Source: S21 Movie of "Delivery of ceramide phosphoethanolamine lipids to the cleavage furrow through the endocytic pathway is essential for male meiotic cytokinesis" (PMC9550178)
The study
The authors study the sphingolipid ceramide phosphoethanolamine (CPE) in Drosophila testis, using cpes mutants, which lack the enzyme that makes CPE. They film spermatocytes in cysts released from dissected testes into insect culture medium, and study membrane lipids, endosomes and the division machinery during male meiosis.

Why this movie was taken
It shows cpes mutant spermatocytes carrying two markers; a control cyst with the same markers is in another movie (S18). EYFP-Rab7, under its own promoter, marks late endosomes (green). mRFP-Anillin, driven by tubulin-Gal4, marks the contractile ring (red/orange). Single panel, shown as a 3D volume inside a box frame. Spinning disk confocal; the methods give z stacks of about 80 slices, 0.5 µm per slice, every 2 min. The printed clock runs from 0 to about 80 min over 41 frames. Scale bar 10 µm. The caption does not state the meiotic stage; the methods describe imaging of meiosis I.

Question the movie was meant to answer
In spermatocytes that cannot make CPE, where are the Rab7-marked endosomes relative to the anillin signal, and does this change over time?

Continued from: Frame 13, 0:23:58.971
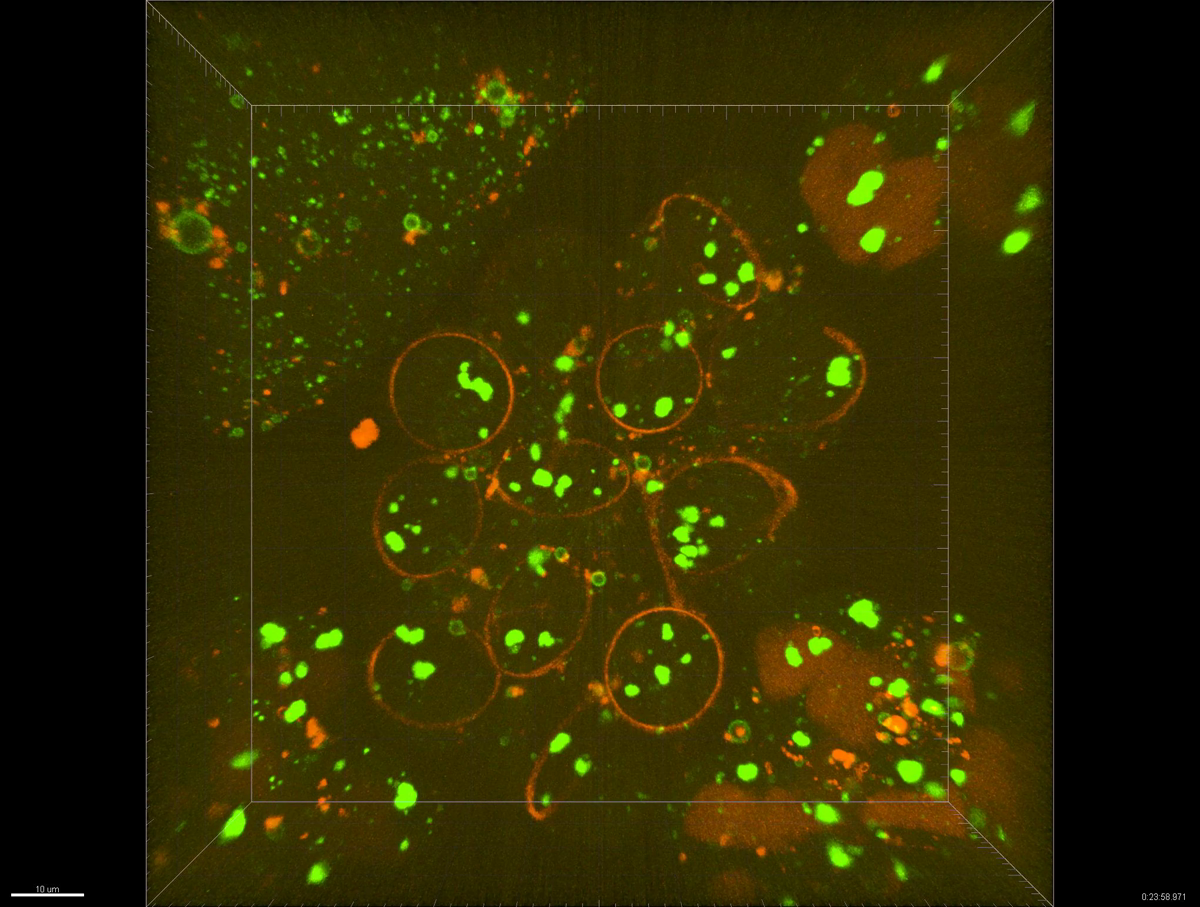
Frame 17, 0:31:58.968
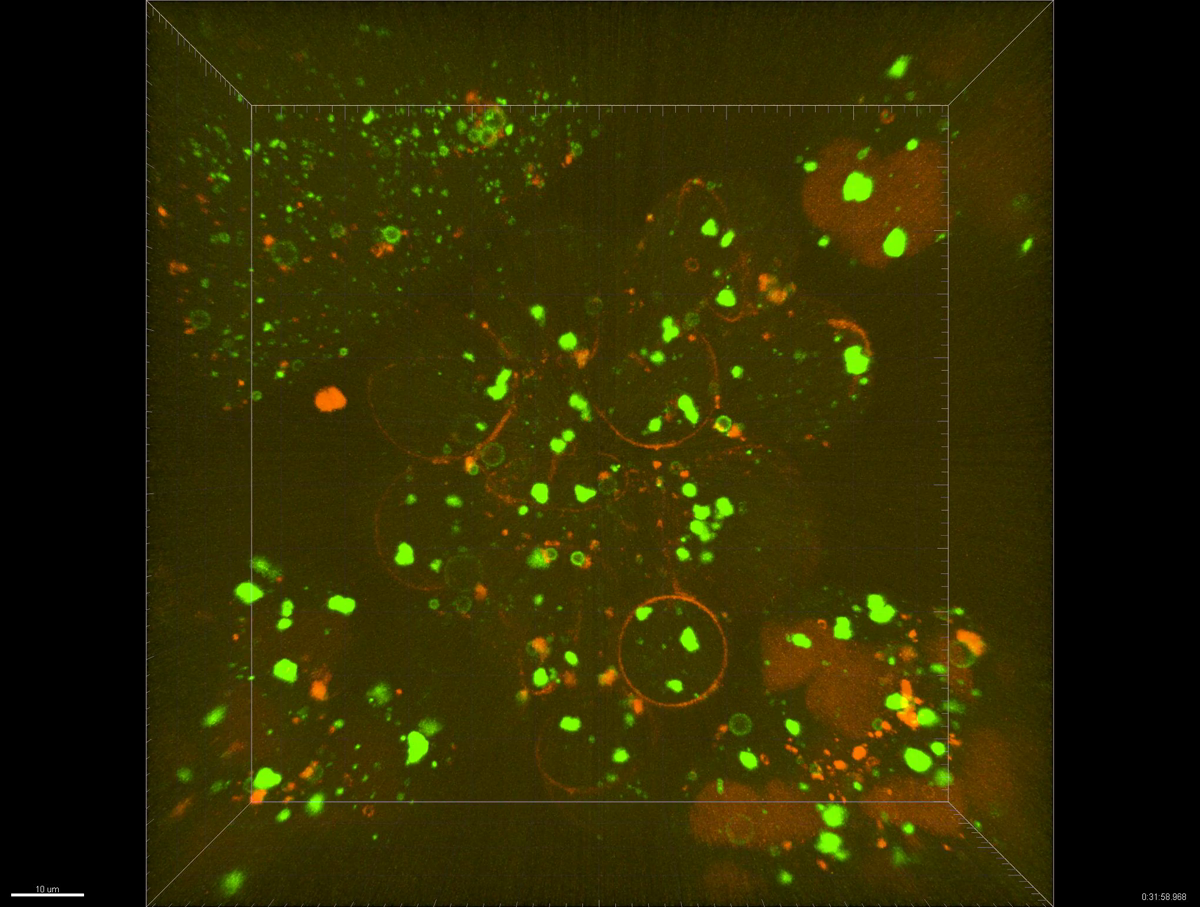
Cytokinesis is failing in most of the cyst: rings that had begun to constrict are relaxing outward while losing anillin. The left-hand ring widens from about 16.5 to 20 µm and the middle one from about 14.5 to at least 17 µm, undoing most of their earlier shortening. The lower-left ring, complete only minutes ago, widens and disappears, and the right-hand cell's thick band fades to a thin strand. The left-hand band loses over two thirds of its anillin signal while neighbouring nuclei lose about a tenth, so bleaching cannot explain this. Cortical tension is probably pulling the bands open as their grip on the membrane weakens, although I can't see the plasma membrane itself.

Only the ring below the right-hand cell stays complete, narrowing from about 16 to 15 µm. Its band nevertheless dims by about a third in the last four minutes, so it is losing anillin while still constricting. The bottom loop has turned face-on as a faint circle.

Rab7 endosomes mostly remain inside the former ring outlines. In the cell that had the brightest ring and in the left-hand cell, large ones now lie against the surviving anillin arcs, but others sit far from any band, so their proximity may be incidental. They do not gather around the one persistent ring.

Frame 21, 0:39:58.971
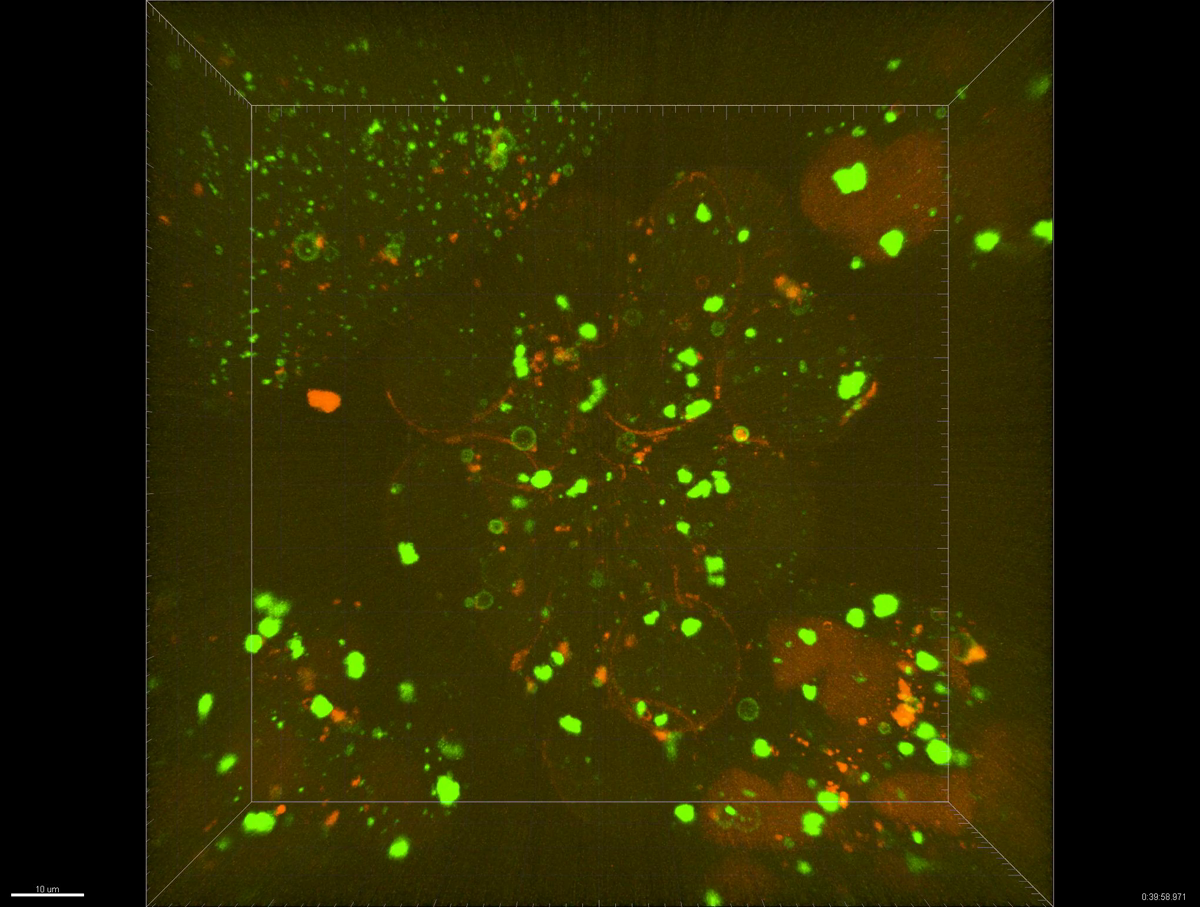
The last well-formed contractile ring in the cyst now fails like its mates. It widens steadily from about 15 to 18 µm, at roughly 0.4 µm per minute, as its anillin band thins and breaks into beaded strands. The band had already dimmed by about a third while the ring was still narrowing, so loss of anillin probably comes before loss of tension here. It then loses a further two thirds, against 10–15% in neighbouring nuclei, so bleaching is a minor part. Anillin is left as an uneven thickening along one side of the ring, suggesting that it slips into local bundles instead of detaching uniformly.

The left-hand and middle rings are reduced to their lower arcs, and the bottom loop has almost vanished. No cell shows a completed furrow.

Two Rab7 endosomes now sit beside the last ring's residual anillin, and the large one in the cell that had the brightest ring stays within about half a micrometre of its shrinking arc. Others remain dispersed or clustered well away from anillin, so these contacts form no consistent equatorial accumulation.

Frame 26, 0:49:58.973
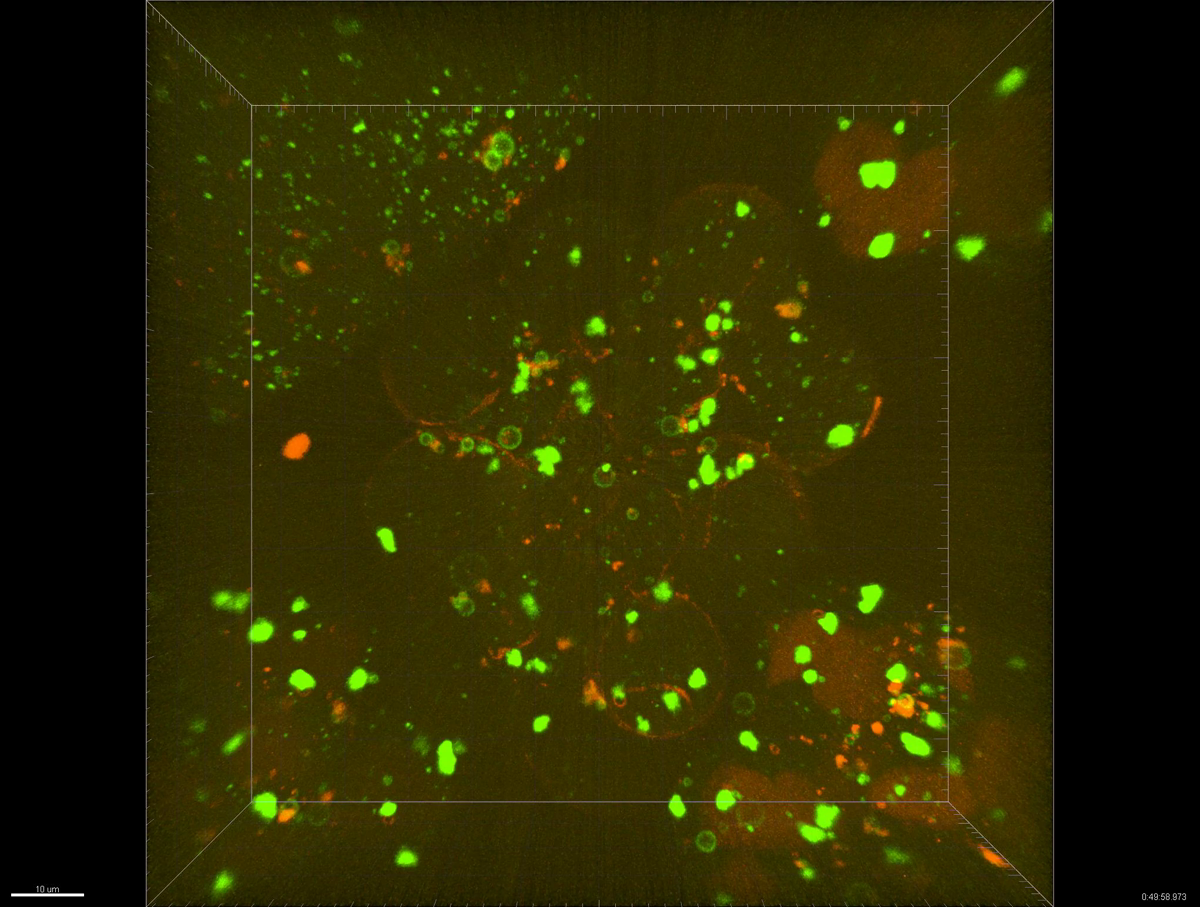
The cyst has not recovered from its failed division: the surviving anillin is condensing into one-sided bundles while the cells remain wide and round. In the lower cell, the thickening along the ring's edge becomes a curved band about 11 µm long that lies inside the thin outline, which stays about 18 µm across. A separate anillin ring about 2 µm wide sits at the band's end; it was already there before the contractile ring formed, so it is probably a ring canal. Some myosin activity may persist, but bundles no longer linked around the equator cannot close a furrow. Faint outlines around several cyst-mates probably mark anillin spread along the cortex, and I see no pinched pairs of daughter cells.

The outermost right-hand cell's arc shortens into a dense bar about 6 µm long, and its large Rab7 endosome stays within about 1 µm of it as the two move through the cell. Beside the left-hand cell's residual strand, three hollow endosomes form a row, although projection could place them there. Elsewhere, Rab7 bodies remain clustered or scattered away from anillin.

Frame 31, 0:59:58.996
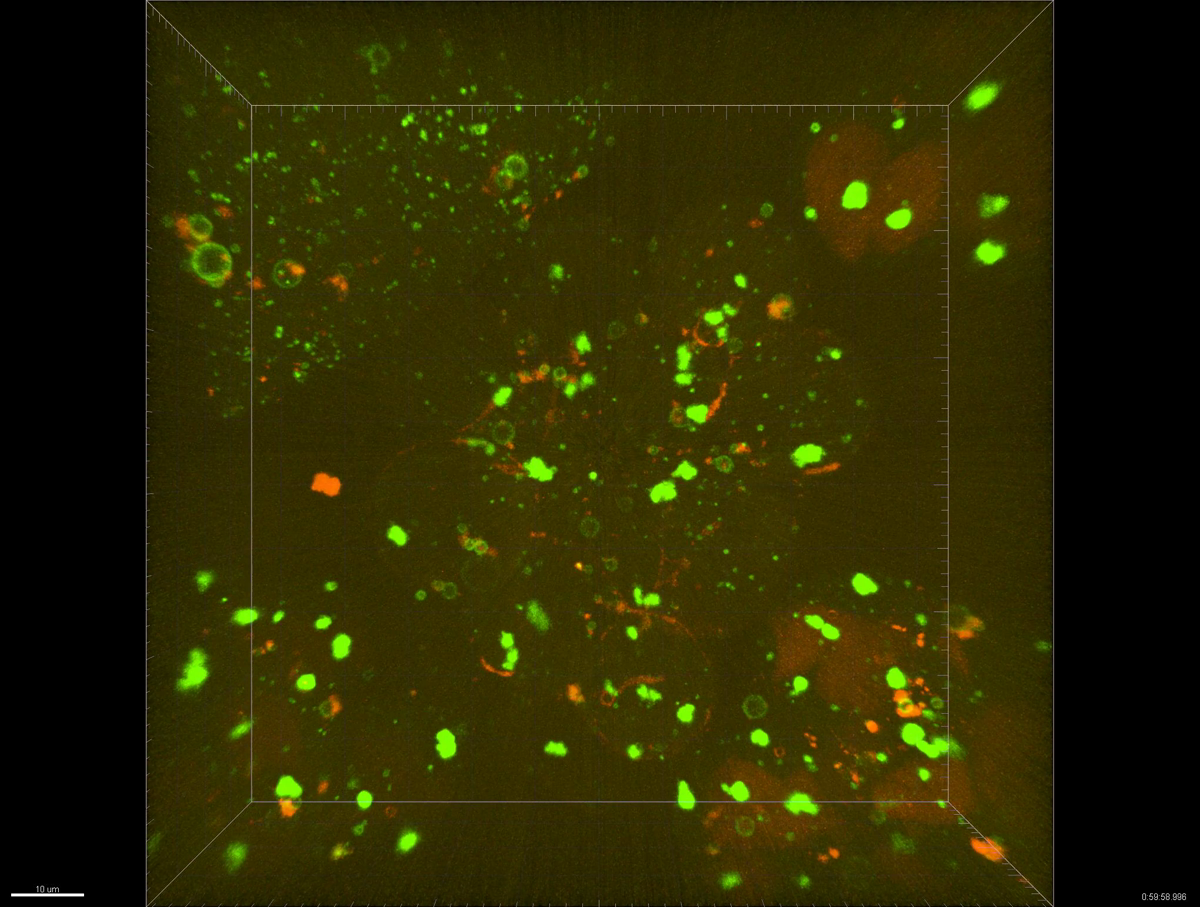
The failed contractile rings keep collapsing into short, disconnected bundles, and no cell in the cyst regains a closed ring. The lower cell's outline fades and its curved band shrinks to a short strand, while separate threads appear along its upper edge. Loose anillin fragments among the upper-right cyst-mates become a bent bundle about 5 µm long, and threads in a cell left of the lower one tighten into a small arc. Anillin, probably with actin and myosin, can evidently still bundle locally, so the defect seems to lie in keeping these bundles joined and anchored around the equator. Neighbouring nuclei dim by less than 10% in these ten minutes, so the change of shape is not a bleaching effect.

In the outermost right-hand cell, the large Rab7 endosome remains within about 1 µm of the anillin bar, touching it at times, as both shift across the cell. The two may be joined, or the collapsing cortex may carry both, and projection could still contribute. Other clusters lie beside the new bundles, but the row of hollow endosomes has dispersed and many Rab7 bodies remain far from anillin.

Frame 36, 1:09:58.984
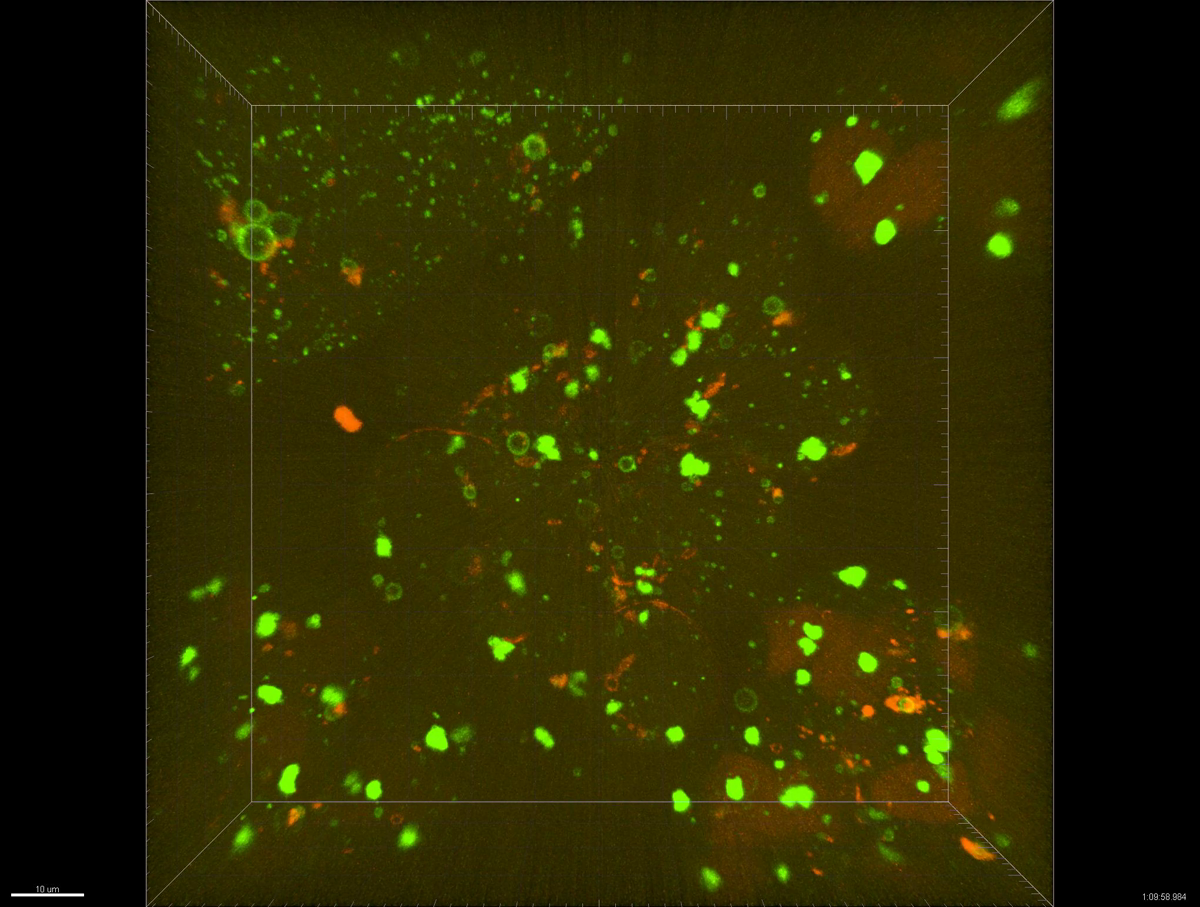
The anillin left over from the failed rings keeps contracting into shorter remnants, and still no cyst-mate re-forms a ring or shows a furrow. The bar in the outermost right-hand cell shortens from about 5 to 4 µm, the bent bundle among the upper-right cells thickens into a stub, and the lower cell's last strand shortens beside its probable ring canal, a small anillin ring that keeps its size. Threads along that cell's upper edge gather into a clump with a thin tail. Residual myosin could be pulling in bundles no longer held around the equator, but anillin alone can also shorten actin bundles in vitro [PMC8319318]. The border between the left-hand cell and the one below it is an exception: a thin arc there, now more distinct, follows the wide, rounded outline of the lower of the two.

Large Rab7 endosomes stay beside several of these remnants. In the cell left of the lower one, they draw into a three-lobed cluster against the shrinking arc. Across the cyst, however, only about a tenth of the anillin lies within 1 µm of a Rab7 body, no more than random placement would give. Collapsing cortex could carry both together, and many endosomes remain far from anillin.

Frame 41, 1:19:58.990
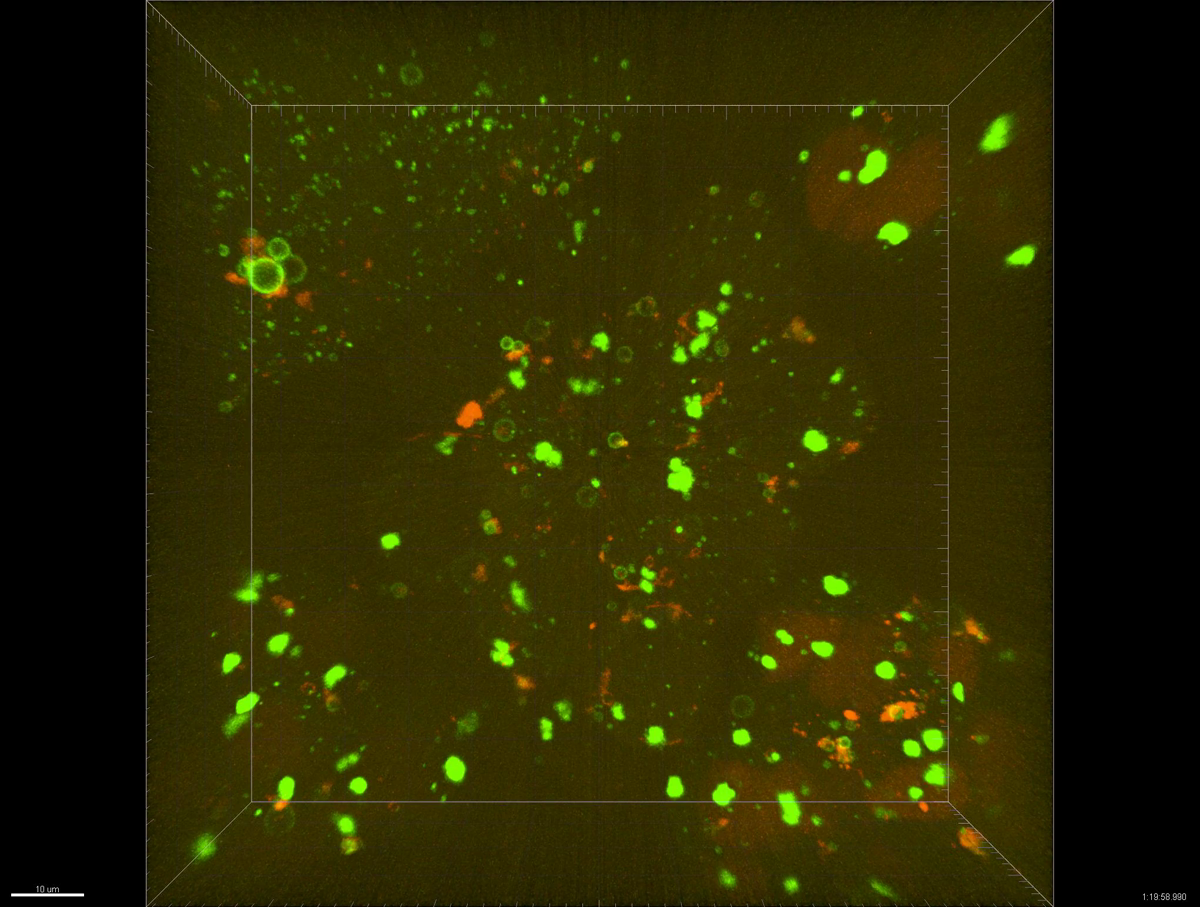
The cyst ends the movie without dividing, as its contractile-ring remnants keep shortening and fading. The anillin arc below the left-hand cell, the last to follow a rounded outline, becomes thinner and a few micrometres shorter but is still present. The thick aggregate now beside it drifted in from outside the cyst, so it is not new recruitment. The lower cell's threads break into short pieces, and the outermost right-hand cell's bar shortens from about 4 to 3 µm. Residual contraction probably continues while anillin also leaves the bundles; neighbouring nuclei hardly dim in these last ten minutes.

In the cell left of the lower one, the anillin arc has almost disappeared while the three-lobed Rab7 cluster persists, so the cluster does not depend on it. The right-hand endosome has moved to nearly 2 µm from its bar, the widest gap in over half an hour, though another cluster stays beside the bent bundle. Across the movie, a few Rab7 endosomes stay close to single remnants for many minutes, but there is no sustained enrichment at the rings. Cells lacking CPE assembled rings and began constriction but failed to sustain it. In the control movie with the same markers, rings do close down to a few micrometres, which supports a defect tied to CPE loss, although one cyst of each cannot prove it.

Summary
Spermatocytes in a cyst divide nearly together, using anillin to link actomyosin to the membrane at the equator. Here, cells lacking CPE built contractile rings but did not complete division. Faint anillin arcs at 0 min became closed bands about 20 µm across in at least six cells by 8 min; slower cyst-mates followed by about 24 min. Leading rings narrowed from about 8-12 min, the left-hand one to about 16 µm. From 20-24 min rings lost anillin, broke or widened, and by 32 min most had relaxed. The last good ring narrowed to about 15 µm, dimmed while still narrowing, then opened to 18 µm by 40 min. Remnants shortened into bundles and faded by 80 min, with no completed furrow visible. In the control movie (S18), three rings followed from 12-14 µm closed to about 3-4 µm within roughly 20 min and stayed intact.

Anchoring or continuity of the ring probably failed, but the plasma membrane is unlabelled. Bleaching is real: nuclei of neighbouring cells lose about 80% of their signal over the movie, half of it in the first 12 min. They lose only about a tenth between 24 and 32 min, when the left-hand ring loses over two thirds, and bleaching cannot widen a ring or break one side.

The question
Rab7 endosomes stay dispersed or clustered in the cytoplasm, often inside ring outlines, without collecting along anillin. While rings are present, about 0-20% of each outline lies within 1 µm of a Rab7 body. Later, anillin remnants lie as close to Rab7 bodies as random placement would give, although one large endosome stays within about 1 µm of its shrinking bar for most of 36-76 min. The movie answers clearly that there is no sustained enrichment at the ring, but only partly where endosomes lie in three dimensions, because a face-on ring hides their position along the spindle axis.

The control differs: Rab7 bodies gather inside the ring, and as it closes below about 9 µm roughly half its outline comes to lie within 1 µm of them. At 12-14 µm, however, control rings look like mutant ones (0-26% of the outline). The mutant's lack of Rab7 at the ring could therefore follow from rings that never close, instead of causing the failure.

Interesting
First, failing rings often open on one side, leaving an arc that shortens (24-60 min). Local detachment with continuing contraction could explain this; one-sided ring loss also occurs when COPII vesicle proteins are depleted [PMC11050551]. I am fairly sure of the pattern, less of the cause; imaging myosin and a membrane marker together, with laser cuts, would test it.

Second, scattered Rab7 bodies become fewer, larger clusters, from about 66 to 47 resolved bodies between 0 and 24 min with little change in total area. Control cells also cluster them, so gathering does not need CPE. This could be fusion, or tethering as the spindle reorganizes. Confidence is moderate, given projection; tracking in single slices, with microtubules labelled or depolymerized, would help separate these.

Third, the upper-left group has many small Rab7 puncta and a few large hollow vesicles beside anillin clumps, unlike the large bodies elsewhere. It may be another stage or cell type, with clumps perhaps being degraded. This is a guess; stage and cell-type markers and a lysosomal marker would test it.

